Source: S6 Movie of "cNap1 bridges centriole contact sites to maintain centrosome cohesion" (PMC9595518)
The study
The author examines how the two centrioles of a human interphase centrosome are kept close together, and the part played by cNap1 (CEP250), a protein of the proximal centriole end, using live imaging, expansion microscopy, overexpression and tethering to other organelles.

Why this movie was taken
It is part of the description of how cNap1 behaves when overexpressed from a cDNA plasmid in living U2OS cells. Such expression is known from earlier work to give cNap1 accumulations at centrioles and as patches in the cytosol. Red is mScarlet-I fused to full-length cNap1; it is the only channel. No nuclear, membrane or centrosome marker is shown, so cell outlines and centrosomes cannot be identified. Single panel, 61 frames, no printed clock or scale bar. The caption gives 30-min intervals, but a related figure panel describes imaging over minutes, so the interval is uncertain. Whether frames are projections or single slices is not stated.

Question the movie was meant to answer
What do the mScarlet-I-cNap1 patches do over time, in shape, size, number and position?

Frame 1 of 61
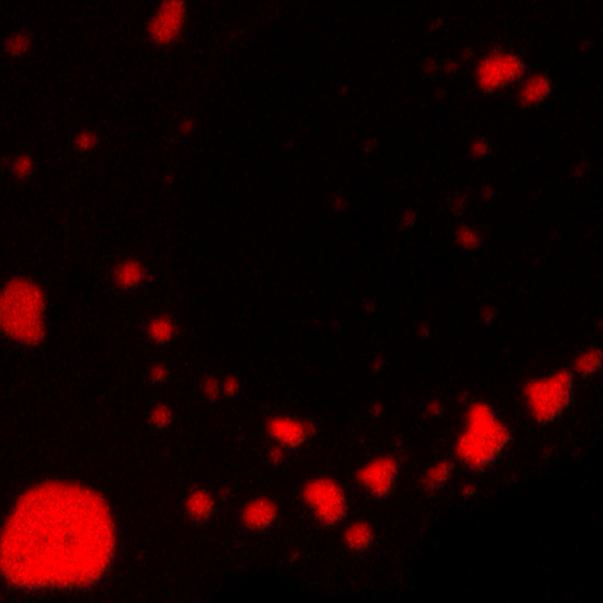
CNap1 is a long coiled-coil protein that sits at the proximal end of each centriole. In other work it anchors rootletin fibres that help hold the two centrioles of an interphase centrosome together, until Nek2 kinase activity releases the linker before mitosis; overexpressing its C-terminal domain alone gives large self-assembled patches [PMC4038944]. Here U2OS cells make far more mScarlet-I-cNap1 than the centriole ends can probably hold, and the excess self-associates into patches. The movie asks whether those patches behave as rigid aggregates, which would keep their shapes and stick side by side, or as fluid condensates, which would merge and round up.

cNap1 is already strongly partitioned at the start: dozens of separate bodies stand out against a faint dilute pool. That pool is about half as bright inside one large, smooth-edged oval, probably the nucleus, and vanishes beyond an edge, probably the cell margin. Most large patches therefore lie in cytoplasm, many along the nuclear border. They range from barely detectable specks to one body many times wider than most, with a few small dim spots inside that may be pockets excluding cNap1. Many small patches are roundish, as surface tension would favour, but several larger ones are lobed or angular: caught part-way through fusion, stuck, or squeezed by neighbouring organelles. One frame cannot decide, so neighbours lying close but separate are the pairs to follow. Any body could include a centrosome, but without a marker none can be assigned.

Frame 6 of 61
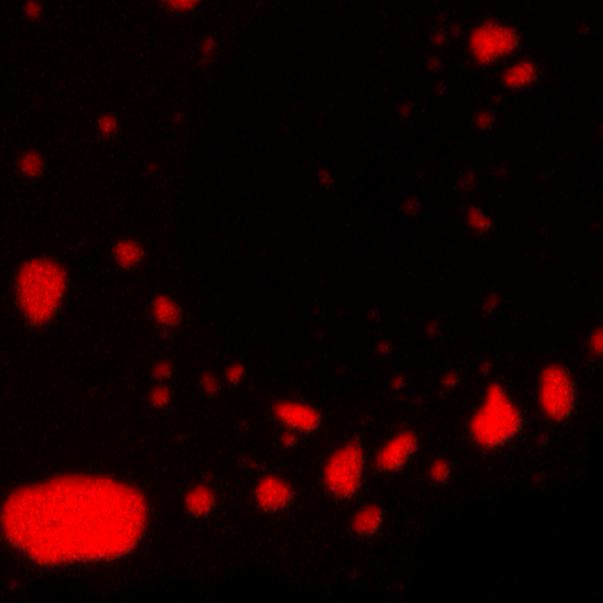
The cNap1 patches are deforming and partly relaxing, which favours soft, fluid-like condensates over rigid aggregates. The two-lobed patch in the lower row loses its waist and becomes one compact body within two frames. A nearby patch absorbs the small bulge on its side and becomes a smooth oval, the likely end of a fusion. The angular patch farther along the row also smooths into an oval, while its large lobed neighbour becomes a teardrop.

Surface tension alone would not explain the rest. The newly rounded patch then grows a point and elongates, and the largest body flattens and lengthens, briefly showing a pointed corner. Something, perhaps cytoskeleton, organelles or cell movement, probably pulls or squeezes them, though a change in the plane viewed could contribute. Contact is also not instant fusion: the large upper pair stays separate, and two small patches on the left draw closer without joining. Much of the group shifts together, so that displacement need not mean individual patch transport.

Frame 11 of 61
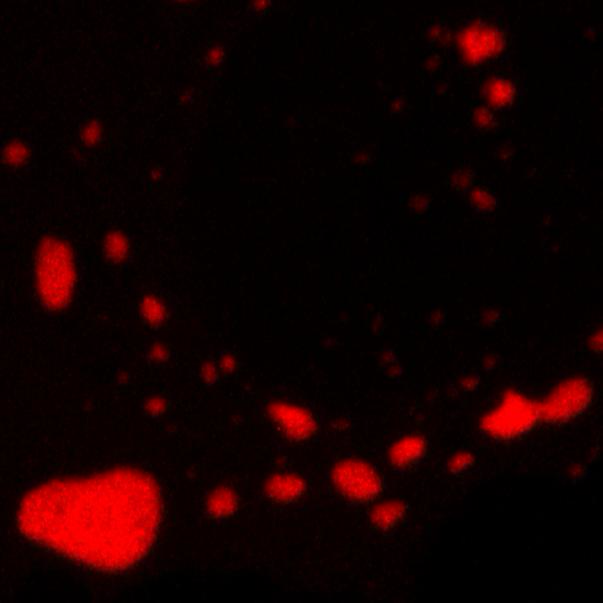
Two large cNap1 patches on the right are joining, a clear view of how these bodies may merge. The teardrop and its oval neighbour close their gap, touch at a narrow point by frame 8, and by frame 11 share a thicker, continuous neck. A widening neck is what surface tension would produce if material flows between them. Yet the pair has not rounded up and both halves stretch along their common axis, so the material is probably viscous, or something is pulling on it. Mixing itself cannot be seen with one label.

A much smaller fusion runs almost to completion meanwhile. The satellite beneath the bent patch above the lower row, separate through frame 7, touches it at frame 8, is a lobe of it by frame 9, and is only a broad shoulder by frame 11. Faster relaxation of a smaller partner is expected if surface tension works against viscosity.

Elsewhere, the pointed patch in the lower row becomes a smooth oval again, so its distortion was reversible. The largest body changes from a flattened oval to a wedge, and the big patch on the left narrows into a rod, fitting outside forces on soft bodies. The large upper pair and the small vertical pair on the left move apart, so proximity does not commit patches to fusion.

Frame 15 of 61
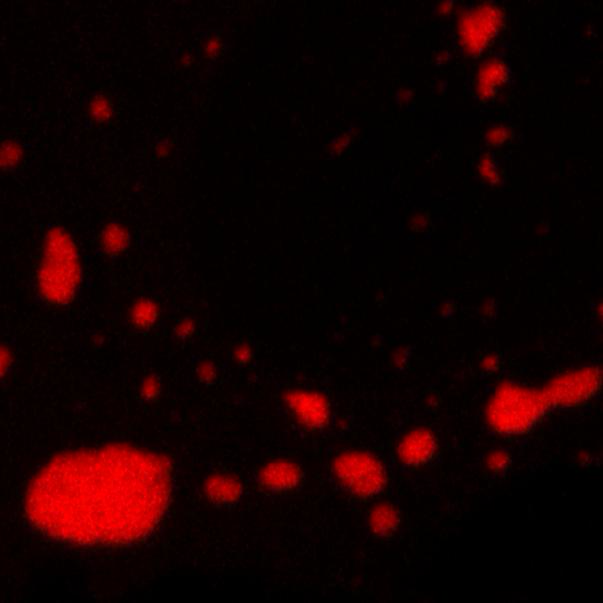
The fusing pair of cNap1 patches on the right is merging unevenly. The neck thickens and the inner half gathers into a compact lobe, as surface tension would drive, but the outer half draws out into an arm that reaches the edge of view. Fluid relaxation therefore seems to be competing with an outside pull, perhaps from cytoskeleton or moving organelles. A second probable fusion occurs near the top: a small patch touches its larger neighbour by frame 13, and by frame 15 the two form one notched body.

The patch beside the largest body is round in frame 13, smeared and stretched to a point toward the next patch in the row in frame 14, and a short oval again in frame 15, still separate. The flank of the largest body facing it is dented in that same frame, so one moving structure may have disturbed both. The stretched patch is also dimmer and broader, however, so movement during scanning may exaggerate its shape. Several lower-row patches round up, while the largest body changes from wedge to broad oval and the left rod tapers. A small patch on the left nears a larger one, then moves away unmerged, so close approach remains reversible.

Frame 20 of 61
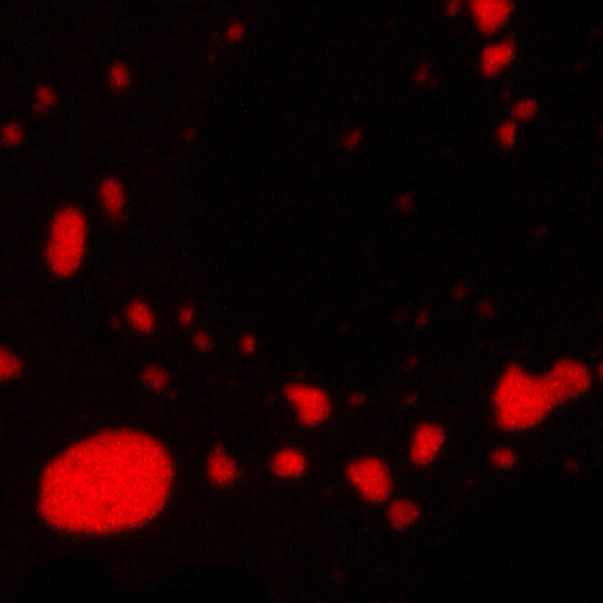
The fusing cNap1 pair on the right is now pulling together: the outer arm shortens, the neck broadens, and by frame 20 the two halves form one thick body with a shallow saddle. The pull that drew out the arm has probably weakened, letting surface tension gain ground. The small patch just above touches the inner lobe around frame 18, then becomes a bump and finally a corner of it, probably a third partner being absorbed.

The largest body also relaxes, losing its corner and flattened top over five frames to become a smooth oval, as a viscous liquid would. Local distortion persists elsewhere. Its small neighbour sprouts a thin point in frame 20, the bent patch above the lower row keeps its tip throughout, and the left rod shortens, then lengthens again, so outside forces probably still act patch by patch. The small vertical pair at upper right swings close together, but fusion is not yet clear.

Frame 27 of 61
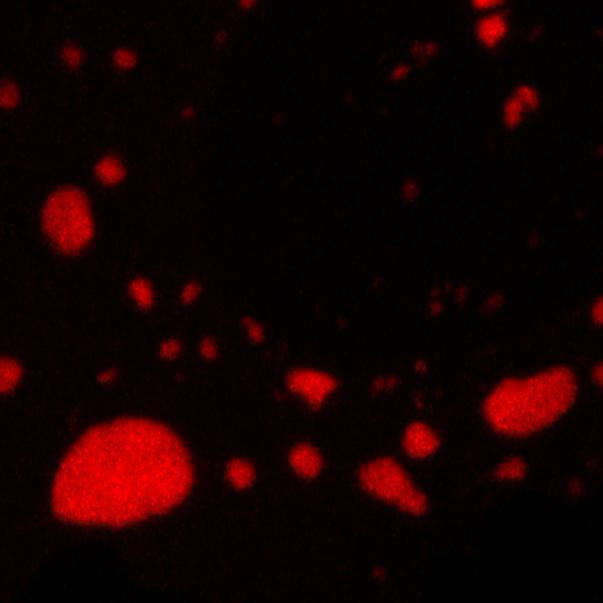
The cNap1 pair on the right has completed its merger: the saddle fills, the arm is absorbed, and by about frame 25 one smooth bean-shaped body remains. Rigid grains stuck together would have kept their two-lobed outline, so this is good evidence for flow. A new fusion follows in the lower row, where two patches touch around frames 22 to 23, form a neck, and become a single tapered body by frame 27. This smaller pair advances faster than the first, as expected if relaxation time grows with size, although the earlier outside pull may also have slowed that pair. The small vertical pair at upper right is now in contact, with a notch still between its halves.

The left rod relaxes into a broad oval, and the largest body's neighbour loses its point. The largest body itself becomes boxy and cornered, then domed over a flat base, so something nearby probably still presses on it. A faint speck above it from frame 26 could be newly formed or simply moving into view.

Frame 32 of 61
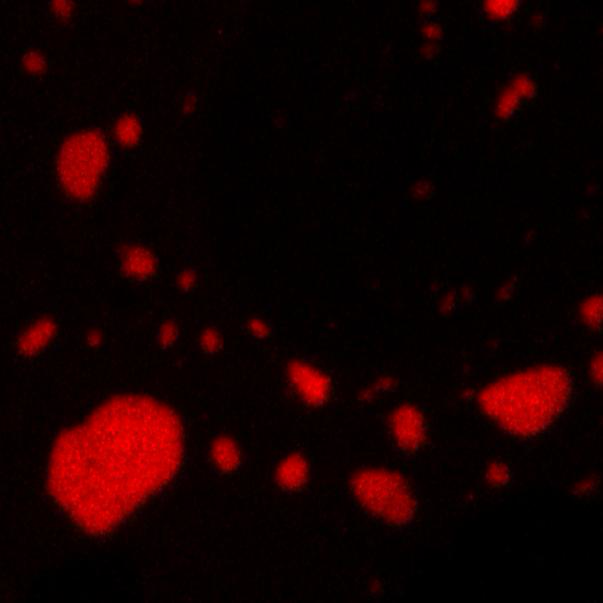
The cNap1 patches keep flowing, and new shapes suggest they are also being tugged at very small points. The tapered patch in the lower row finishes its fusion, passing through a lumpy half-moon around frame 30 to a broad oval by frame 31. On the left, one patch spins out a thin thread in frame 28 that is gone in frame 29, and a smaller one does the same in frame 31. Such brief threads fit a soft material drawn out locally, probably by motors or a passing organelle, and then recoiling.

Outside forces still reshape larger bodies. The merged right body sharpens into a wedge, and the largest body becomes notched and pointed with no visible partner, so an unlabelled structure probably indents it. The upper-right pair keeps its waist despite its small size, so size alone does not set fusion speed. The upper-left patches shift much farther than those on the right, so this movement is not uniform drift.

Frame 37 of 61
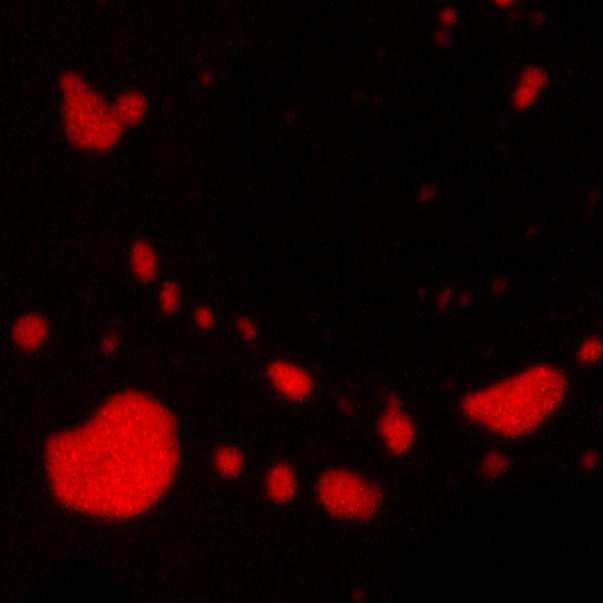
Several cNap1 fusions are starting or finishing at once, and patch number falls as the condensates coarsen. At upper left, the large patch, which was the rod in earlier frames, draws out a tail in frame 35, recoils to an oval by frame 36, and by frame 37 has joined two neighbours, leaving a three-lobed outline not yet rounded. One partner had stayed close but separate for many frames and the other approached more recently, so contact is probably the slow step. In the arc of small patches on the left, two become one elongated body between frames 34 and 35, probably by rapid fusion, though one could have left view. A dim speck also meets a lower-row oval in frame 37, forming a neck. Some of the fall in number also comes from patches leaving view.

The upper-right pair finally fills in its waist, so its fusion was slow, not blocked. The largest body rounds off its lower point while its notch deepens into a smooth hollow: free edges relax, while an unlabelled structure probably keeps pressing one side. A separate patch at the left edge of view, elongated at frame 32, is round by frame 37.

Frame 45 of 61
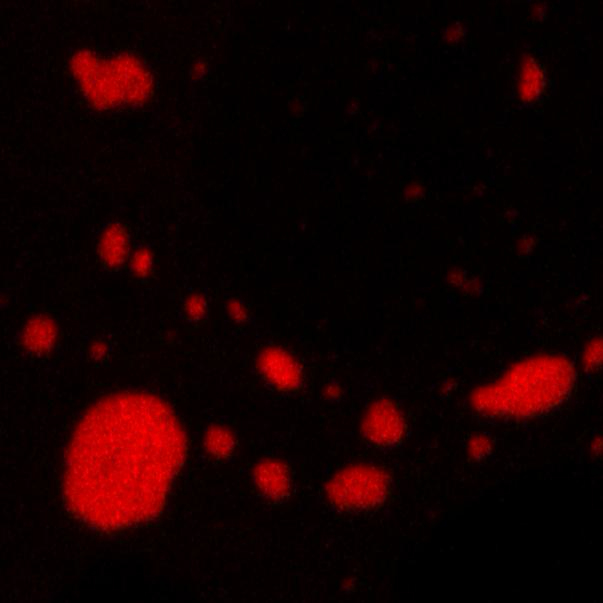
The largest cNap1 condensate fills in its deep hollow within about three frames and is nearly round by frames 41 to 42. It had no visible partner, so this is relaxation without fusion: whatever pressed on it probably moved away, and surface tension restored the outline, although a change in the plane viewed could contribute. By frame 45 it has a new, shallower dent on the opposite side, so deforming forces probably persist.

The three-lobed patch at upper left partly coalesces. Its narrow neck thickens into a heart shape by frame 40, but by frame 45 the patch has widened, with a knob and saddle, so flow and outside deformation still compete. The lower-row oval takes in its small partner by frame 38 and becomes compact, a much faster fusion. The merged body on the right stretches into a tapered end again, without splitting.

In the left arc, the two uppermost patches close most of their gap by frame 45 but remain separate.

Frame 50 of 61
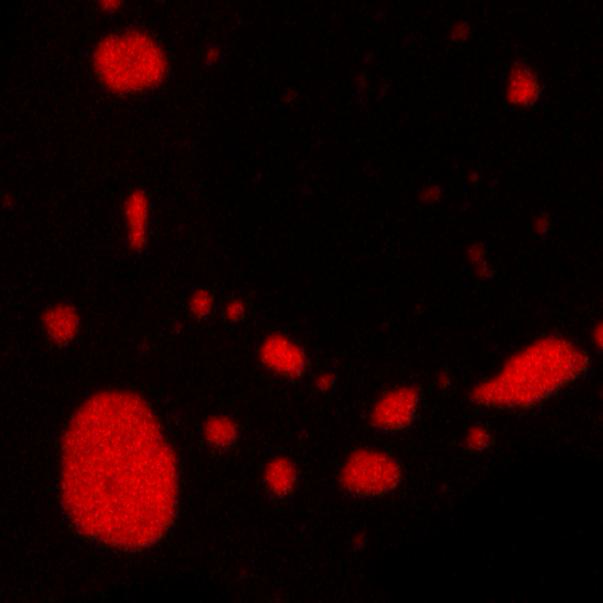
The two uppermost cNap1 patches in the left arc finally fuse, after many frames side by side. They touch in frame 46 and share one elongated outline by frame 47, so the joining is quick once contact is made, again pointing to contact as the slow step. The product does not round up, though: by frame 50 it is a thin, straight rod. Surface tension should shorten it, so it is probably being stretched or squeezed along a filament or between organelles, although tilting out of the plane viewed could also narrow it.

At upper left, the three-lobed patch becomes a compact oval by frame 47, is notched again in frame 48, and is nearly round by frame 50. The largest body likewise gains a sharp notch in frame 48 that is mostly gone one frame later, leaving a taller oval. Such reversible dents fit brief pushes on a fluid body. The merged right body stays tapered, so the force on it is probably sustained.

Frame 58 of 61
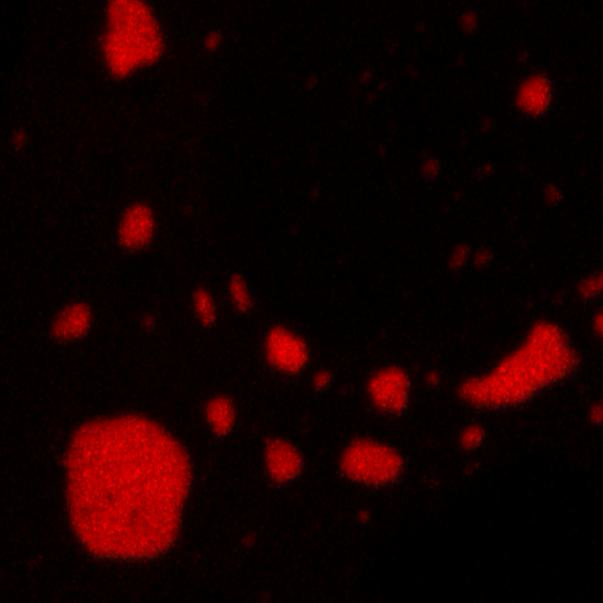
The cNap1 condensates still recover from severe deformation. The newly fused rod in the left arc shortens and thickens into a compact oval by frames 54 to 55, so the stretch on it was probably released. The upper-left body opens a broad hollow in frame 52, which by frame 54 is a narrow cleft about a third of the way through, with a faint dim seam beyond it and the far lobe drawn to a point. The cleft closes by frame 55, as expected if an unlabelled structure pressed into a fluid and then withdrew. The body also joins the small patch above it by frame 55, although the edge of view hides the full outline.

The largest body changes from a tall oval to a broad, blunt-cornered shape, and the right body bends with a hollow side, so forces persist there. Two small arc patches elongate nearly in parallel by frame 57, suggesting a shared local pull or flow, though motion during scanning could contribute. The faint pair over the probable nucleus, touching in frame 50, separates from about frame 54 and is still apart at frame 58, so contact at this resolution still does not ensure fusion.

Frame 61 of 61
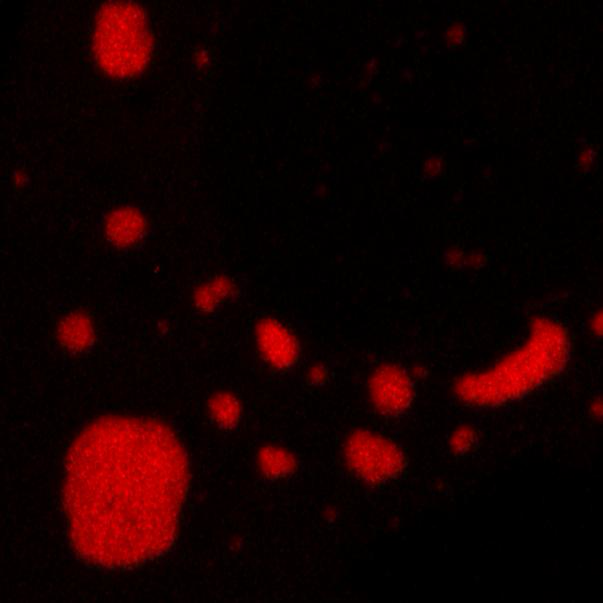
The last new contact is between the two small arc patches that had stretched in parallel. They are still separate in frame 59, when one draws out a faint tail, but by frame 60 they meet, and frame 61 shows a short two-lobed body with a waist. This is probably early fusion, though the movie ends before it rounds up. The faint pair over the probable nucleus comes back together too, with a waist that does not fill in, so touching outlines can come and go without merging. The patch that was a rod at frame 50 is now almost circular, and the angular upper-left body smooths into an oval, so both have relaxed. The largest body is pinched near its lower end in frames 60 and 61, and the right body stays bent, probably under sustained force.

The bright upper-right patch, well inside the field at frame 60, is gone in frame 61. Several specks around it also shift or vanish, so this part of the cell more likely moved relative to the viewed plane than the patch dissolved; falling counts alone cannot prove coalescence.

Overall, repeated merging and shape recovery support viscous, fluid-like cNap1 condensates; internal mixing remains untested.

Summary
Overexpressed mScarlet-I-cNap1 gathers into bodies from faint specks to one very large mass, leaving a faint dilute pool that fills the cytosol and is about half as bright in a smooth oval, probably the nucleus. Many patches lie along the border of that oval. They behave like viscous droplets: surface tension probably rounds and merges them, while unlabelled structures probably stretch and dent them. Times are frame numbers; patches move only about 1% of a nuclear width per frame, against roughly 7% in the paper's 30-min movie of the same construct, so the interval here is probably much shorter than 30 min. A small satellite fuses between frames 8 and 11. The large right-hand pair touches by frame 8, draws out an arm at frame 15, and becomes one body by about frame 25. A smaller lower-row pair merges faster, between frames 22 and 31. Three upper-left patches join by frame 37 and round up by about frame 50. Two left-arc patches fuse at frames 46 to 47, stretch into a rod, and are nearly circular by frame 61. Another pair has only reached a two-lobed stage when the movie ends. The largest body loses a deep hollow by frames 41 to 42. The merged right body ends bent, and no patch is clearly seen to divide.

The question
The movie answers clearly for shape and merging, and partly for number and position. cNap1 patches deform reversibly, touch, form necks and become larger single bodies (frames 8 to 25, 22 to 31, 46 to 61), as viscous condensates would rather than rigid aggregates. Many small patches stay compact, but larger ones are often irregular. Fusion lowers patch number locally, but patches also enter and leave view, so a total count is unreliable. Neighbours approach, separate or shift together. The upper-left patch travels several times farther than the edge of the probable nucleus, so patches move within the cell, but whether this is directed transport or cytoplasmic flow is unknown. Internal mixing, true volume and absolute speeds remain unknown.

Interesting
1. cNap1 patches often sit side by side for many frames, then join quickly on contact. A faint pair over the probable nucleus instead touches, separates from frame 54 and touches again from frame 59 without merging. A surface layer, intervening organelle or height difference may delay contact or fusion. Confidence: moderate. Test: fast 3D imaging with membrane and cytoskeleton markers.

2. Some deformations are brief (threads, the frame 54 cleft), while the right body stays tapered or bent from frame 45 to 61. cNap1 condensates may be pushed by organelles or coupled to microtubules, actin or rootletin fibres. Confidence: high for deformation, low for cause. Test: image these structures, depolymerise microtubules or actin separately, and deplete rootletin.

3. The largest body's outline enlarges by over a quarter between frames 15 and 60 without a visible fusion, but its interior dims by about a fifth, so its summed signal hardly changes. Flattening or a focus change therefore explains this more simply than recruitment of new cNap1. Whole-field brightness is nearly constant and may have been evened out between frames, so the brightness is only a guide. Confidence: moderate for the larger outline, low for growth. Test: measure volume in 3D, with translation blocked, and use photoconvertible cNap1 to track exchange.

